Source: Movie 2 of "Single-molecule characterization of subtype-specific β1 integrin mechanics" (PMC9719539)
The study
The authors seed human foreskin fibroblasts (BJ-5ta) on passivated glass carrying integrin ligands, each held by a short double-stranded DNA tether that ruptures above a set tension, and compare how different integrin subtypes support adhesion, spreading and force.

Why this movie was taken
It is a control for what the cells are holding on to. The cell had been allowed to spread on LDVP-54pN, a ligand for integrin α4β1 on tethers with a nominal 54 pN tolerance. DNase I, which digests the DNA tether, is then applied. Left panel: differential interference contrast (DIC). Right panel: apparently the same cell by reflection interference contrast microscopy (RICM), where dark regions mark membrane very close to the glass. No fluorescent marker is shown. The printed clock runs from -00:20 to 04:20, read as min:s, so 15 frames are about 20 s apart; time zero is presumably DNase I addition, though this is not stated. Scale bar 10 µm. The file has no descriptive caption; its content was identified from the text and frames.

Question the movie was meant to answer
Does cutting the DNA tethers change the cell's shape or its contact with the surface, and if so, how and when?

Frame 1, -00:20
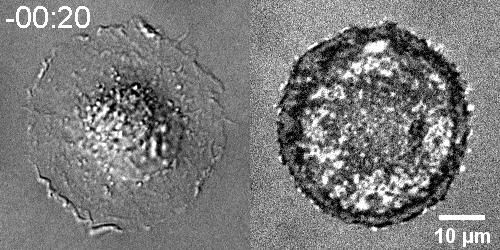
This fibroblast is well spread and close to the glass over much of its underside, most continuously around its rim, before the presumed DNase I addition. Its footprint is a nearly round disc about 40 µm across. In DIC, a thin lamella surrounds a thick, granular centre crowded with organelles, probably including the nucleus, and ridges at the margin suggest small ruffles. The round outline, without a dominant leading edge, fits spreading outward in all directions.

The passivated glass should leave the cell little to grip except LDVP, which α4β1 binds. Integrins generally couple through adaptors such as talin to actin, whose polymerization pushes the edge out while retrograde flow and myosin pull inward. That load would pass through integrin and ligand to the short DNA duplex, so spreading means enough tethers survive to resist it.

RICM shows a nearly continuous dark band of close membrane, about 6 µm wide, at the periphery, and a broken ring of bright patches inside it where membrane probably stands farther off. The mottled centre is still mostly darker than bare glass, so close contact probably extends well inside the rim. RICM reports distance, so these dark areas fit adhesion but do not locate α4β1.

DNase I should cut the anchor outside the cell. If the tethers carry the adhesion, close contact should be lost and cell tension should draw the edge inward; attachment through adsorbed or secreted matrix should persist.

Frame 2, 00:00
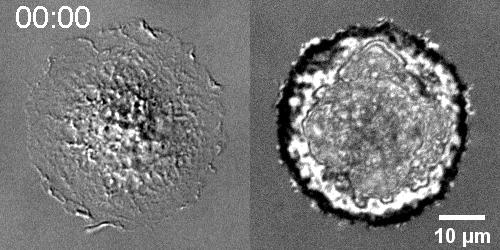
The cell has probably lost close contact beneath most of its body while its rim stays attached. Within 20 s, the dark areas under the interior have given way to RICM signal brighter than bare glass, and the peripheral dark band has narrowed from its inner side, from about 6 to 2–3 µm. Its outer edge has not moved, so the cell has not retracted. Thin light-dark fringes now border a mottled grey central area, as expected if the ventral membrane climbs steadily away from the glass. The remaining rim looks darker, but each frame seems to be displayed on its own contrast scale, so this need not mean tighter contact.

If DNase I has already acted, the sparser central attachments probably failed first, while dense peripheral bonds still resist actomyosin tension, perhaps because tight contact slows enzyme access. Cortical tension or pressure from the cell body could then lift the unanchored membrane. In another movie of this study (Movie 1), a spread, apparently untreated cell keeps its contact pattern almost unchanged between frames 20 s apart, so this is more than ordinary fluctuation. The granular centre also changes texture in DIC, which could be cell body rearrangement, but a focus shift or disturbance during addition could contribute to both changes.

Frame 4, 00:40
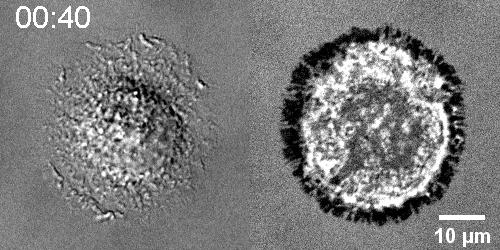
The fibroblast has begun to pull in, as expected if its adhesions are losing their anchors while the cytoskeleton keeps contracting. The outline held through 00:20, then changed within the next 20 s: in DIC the smooth lamella shrank toward a more compact, raised-looking body, while the RICM outline drew in by less than a micron on average. The once-smooth dark rim has frayed into radial teeth and widened inward, from 2–3 to about 4 µm. These teeth are probably retraction fibres and strips of membrane still held by surviving α4β1–LDVP tethers as the edge between them slips inward and the membrane behind them is drawn toward the glass.

DNase I probably severs tethers at random, and each loss would shift load onto its neighbours. A lag followed by retraction fits such shared load, although slow arrival or digestion by the enzyme would also delay it. Retraction nearly all around the cell argues against ordinary one-sided tail retraction.

Beneath the body, the orderly fringes have broken into irregular patches, and by 00:40 parts of the centre are again darker than bare glass. The underside is now uneven in height. Some of it may have come back near the glass, or risen to a height that gives the next dark fringe, so the loss of contact seen at 00:00 may have been partly reversible.

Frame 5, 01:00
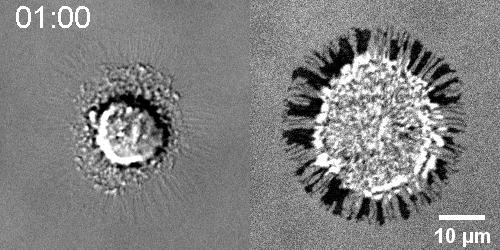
The fibroblast's body is now collapsing inward while the tips of its old margin stay anchored. After the slow start, one 20 s interval has turned much of the spread cell into a tall, rounded mass about 15 µm across in DIC, surrounded by a lumpy skirt that may be blebs or folded surplus membrane. Probably enough tethers have been cut that the remaining bonds can no longer balance actomyosin and cortical tension; so abrupt a change fits load-sharing failure and release of stored tension.

In RICM, the continuous close-contact rim has split into dark strips and fine radial fibres, with background-like glass between them. Their outer ends still mark the roughly 40 µm footprint, but their bases have moved inward, so these are retraction fibres and lamella remnants drawn out from fixed points. Those points could be uncut LDVP tethers or adsorbed matrix. Beneath the body, the darker central area has given way to mottled contrast, consistent with a rough, raised underside.

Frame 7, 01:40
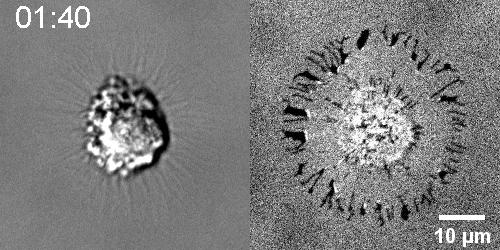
The fibroblast has gathered its remaining lamella into the body, leaving thin tethers to its old margin. In DIC the lumpy skirt narrowed by 01:20, then merged into a single knobbly mass about 18 by 22 µm. Its smooth inward collapse favours folded surplus membrane and cortex over isolated blebs, though blebbing remains possible. Actomyosin contraction and cortical tension probably drive this now that little adhesion opposes them.

At the periphery, the close-contact strips thin and shorten mainly from their inner ends, while their outer tips stay on the original footprint. The cell is therefore peeling off the glass from inside outward, as expected if the rising body pulls each strip upward and DNase I keeps cutting tethers. Between strips and body, RICM resembles bare glass although DIC shows fibres crossing it, so those fibres are probably suspended. The mottled underside has shrunk to about 17 µm, edged by short dark streaks that may be fibre roots or residual near-contacts.

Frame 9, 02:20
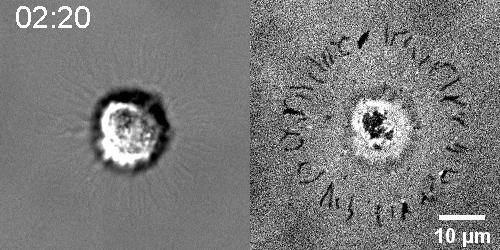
The fibroblast has rounded into a nearly spherical body, and its underside now meets or nearly meets the glass at one central spot. In DIC the knobs along its margin disappear by 02:20, leaving a smooth body about 17 µm across, so cortical tension has probably drawn the folded surplus membrane into a compact surface. In RICM, dark specks gather by 02:00 and merge into an irregular patch about 7–9 µm across, ringed by bright signal, as expected for a convex underside that curves away from the glass. This refines my picture of a rising body: its centre has come closer. Settling, or downward pull from the remaining fibres, could do this without new integrin adhesion.

At the old margin, the broad contact strips hollow into hooks, loops and thin lines. Their interiors detach before their edges, probably as tension gathers the membrane into fibres along the last anchored lines. Radial fibres remain faintly visible in DIC, so some anchors survive, whether uncut tethers or adsorbed matrix.

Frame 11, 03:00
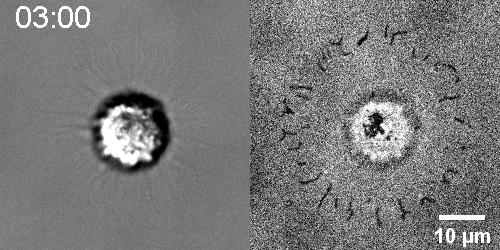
The fibroblast has finished most of its shape change but is still losing its last contacts. Its body stays about 17–18 µm across in DIC, so cortical tension has probably reached a near balance with internal pressure and residual membrane folding. Its underside is becoming more evenly convex: in RICM, a fuller bright zone surrounds the centre, edged by a clearer dark ring that is probably the next interference fringe rather than adhesion.

The central close-contact patch shrinks to roughly 4–6 µm, with scattered specks beside it. New integrin adhesion should have strengthened or widened it: in another movie of this study (Movie 1), the first dark specks under a settling cell spread into a broad patch within about three minutes. A weak, passive touch is therefore more likely here, perhaps easing as fewer fibres pull the body down.

At the old margin, contacts thin, break up and disappear piecemeal, and within 40 s the area of close contact there falls by more than half. This fits continued tether cutting or peeling under tension. The survivors barely slide inward, and straight fibres still radiate from the body in DIC, so some anchors still hold.

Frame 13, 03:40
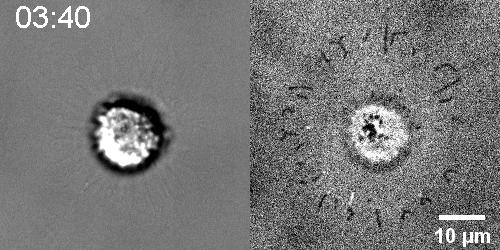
The fibroblast keeps its rounded shape while its remaining attachments fail piecemeal. Close contacts thin, shorten or vanish all around the old margin, and the last broad strip collapses to a thin line by 03:20, while survivors stay near their original positions. This fits anchors being cut or peeled locally rather than sliding inward. Near one surviving contact, a short bright RICM streak appears by 03:40, probably a fibre segment raised slightly off the glass, though one frame cannot establish its fate. The fibres are also slightly fainter in DIC, consistent with losing tension, thinning or leaving focus.

Beneath the body, the central close-contact patch splits in two by 03:20. By 03:40 it is one irregular clump with small specks beside it, about half its area at 03:00, within an otherwise similar bright zone. That is more like a rough membrane touching the glass at a few shifting points than an adhesion growing or renewing.

A small bump grows from one side of the body in DIC between 03:20 and 03:40. It could be a bleb, a membrane fold or a fibre root; the cell shows no sign of spreading again.

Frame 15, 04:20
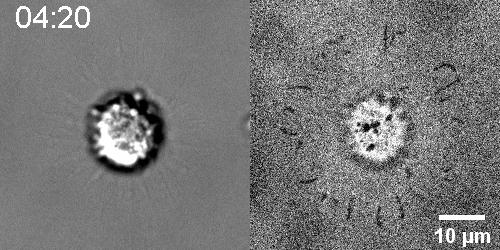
The fibroblast stays rounded, but its surface is still active. The side bump I noted is gone by 04:00, when other parts of the DIC margin begin to bulge, and by 04:20 several small knobs roughen them. Such quick turnover favours small blebs or shifting folds over a lasting fibre root. Bleb-like surface activity is common in rounded cells, where cortical contraction pressurizes the cytoplasm, but these frames cannot confirm blebbing.

Beneath the body, the central clump separates into a few dark specks that rearrange between frames without growing into a stable patch, again suggesting passive touching by a rough membrane. At 04:20 new dark blotches also indent the edge of the bright zone near the knobs, perhaps where knobs dip toward the glass. Along the old margin, one hook fades almost completely and others thin, while several strips persist. One arc that had dimmed at 03:40 is darker again, so some of this fading is fibres changing height rather than lasting detachment. Faint fibres still radiate in DIC, so some anchors outlast the collapse.

Overall, losing broad contact, rounding by 02:20 and not respreading support DNA tethers as the main load-bearing anchors. The stragglers could be uncut tethers or tether-independent attachment. The apparently untreated spread cell in Movie 1 keeps its contacts, but without a mock addition handling effects cannot be excluded here.

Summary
The fibroblast stays spread while α4β1, the expected receptor, grips LDVP on DNA tethers that resist inward actomyosin and cortical tension. At -00:20 it is a disc about 40 µm across with a nearly continuous close-contact rim and much close contact inside it. By 00:00 the membrane inside has changed height and probably lifted, and the rim's dark band has narrowed from about 6 to 2–3 µm, yet the outline holds through 00:20. At 00:40 the rim frays, the lamella shrinks and parts of the centre darken again; by 01:00 the body has collapsed inward. Retraction fibres then span from the body to anchors left on the old margin (01:40), so the cell peels from inside outward rather than sliding its edge in. By 02:20 cortical tension has probably gathered the surplus membrane into a rounded body about 17–18 µm across, touching the glass only near its centre. Through 04:20 peripheral contacts thin and vanish piecemeal, the central contact breaks into shifting specks, small knobs roughen the surface, and the cell does not respread. DNase I probably drives this by removing anchors as contraction continues; in HeLa cells detached with Accutase, rounding likewise needs actin and ROCK activity (PMC10165398).

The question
Yes: after the presumed addition, the cell loses most of its close contact and rounds up. Contact changes first, between -00:20 and 00:00; shape follows from 00:40, collapses by 01:00 and is nearly round by 02:20. Scattered margin contacts persist at 04:20. The movie shows how and when clearly, but establishes cause only partly. It fits DNA tethers bearing most of the adhesion, and a spread, apparently untreated cell in Movie 1 of this study keeps a nearly unchanged contact pattern between frames 20 s apart. But tether cutting is not visible, the addition time is inferred, and the 00:00 change leaves little delay. This single cell has no buffer-only or heat-inactivated DNase control, and the stragglers' anchors are unidentified.

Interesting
1. The interior loses close contact before the rim frays (00:00–00:40). Peripheral bonds may be denser or shielded from DNase I, or cell shape may concentrate lifting force centrally. The centre partly darkens again by 00:40, so a brief disturbance or focus change at addition could contribute. Confidence is moderate for the order, low for the cause. Imaging fluorescent tethers, with and without myosin inhibition and with a mock addition, would separate cutting, pulling and handling.

2. The outline holds for at least 20 s after the first contact change, then fails within about 40 s. Surviving bonds may share load until too few remain, or the enzyme may act slowly. Confidence is high for the timing in this cell, low to moderate for the mechanism. Varying DNase dose, tether density and contractility should separate these.

3. Broad contact strips become hooks, loops and lines from about 02:00, some lasting to 04:20, with their tips near the original margin. In Accutase-treated HeLa cells, retraction-fibre tips instead slid inward (PMC10165398), so here anchors may be lost or kept rather than slipping. The keepers could be uncut tethers or secreted matrix. Confidence is high for the pattern, low for the anchor. A membrane dye, tether fluorescence and fibronectin staining, plus α4-blocking antibody, could identify it.

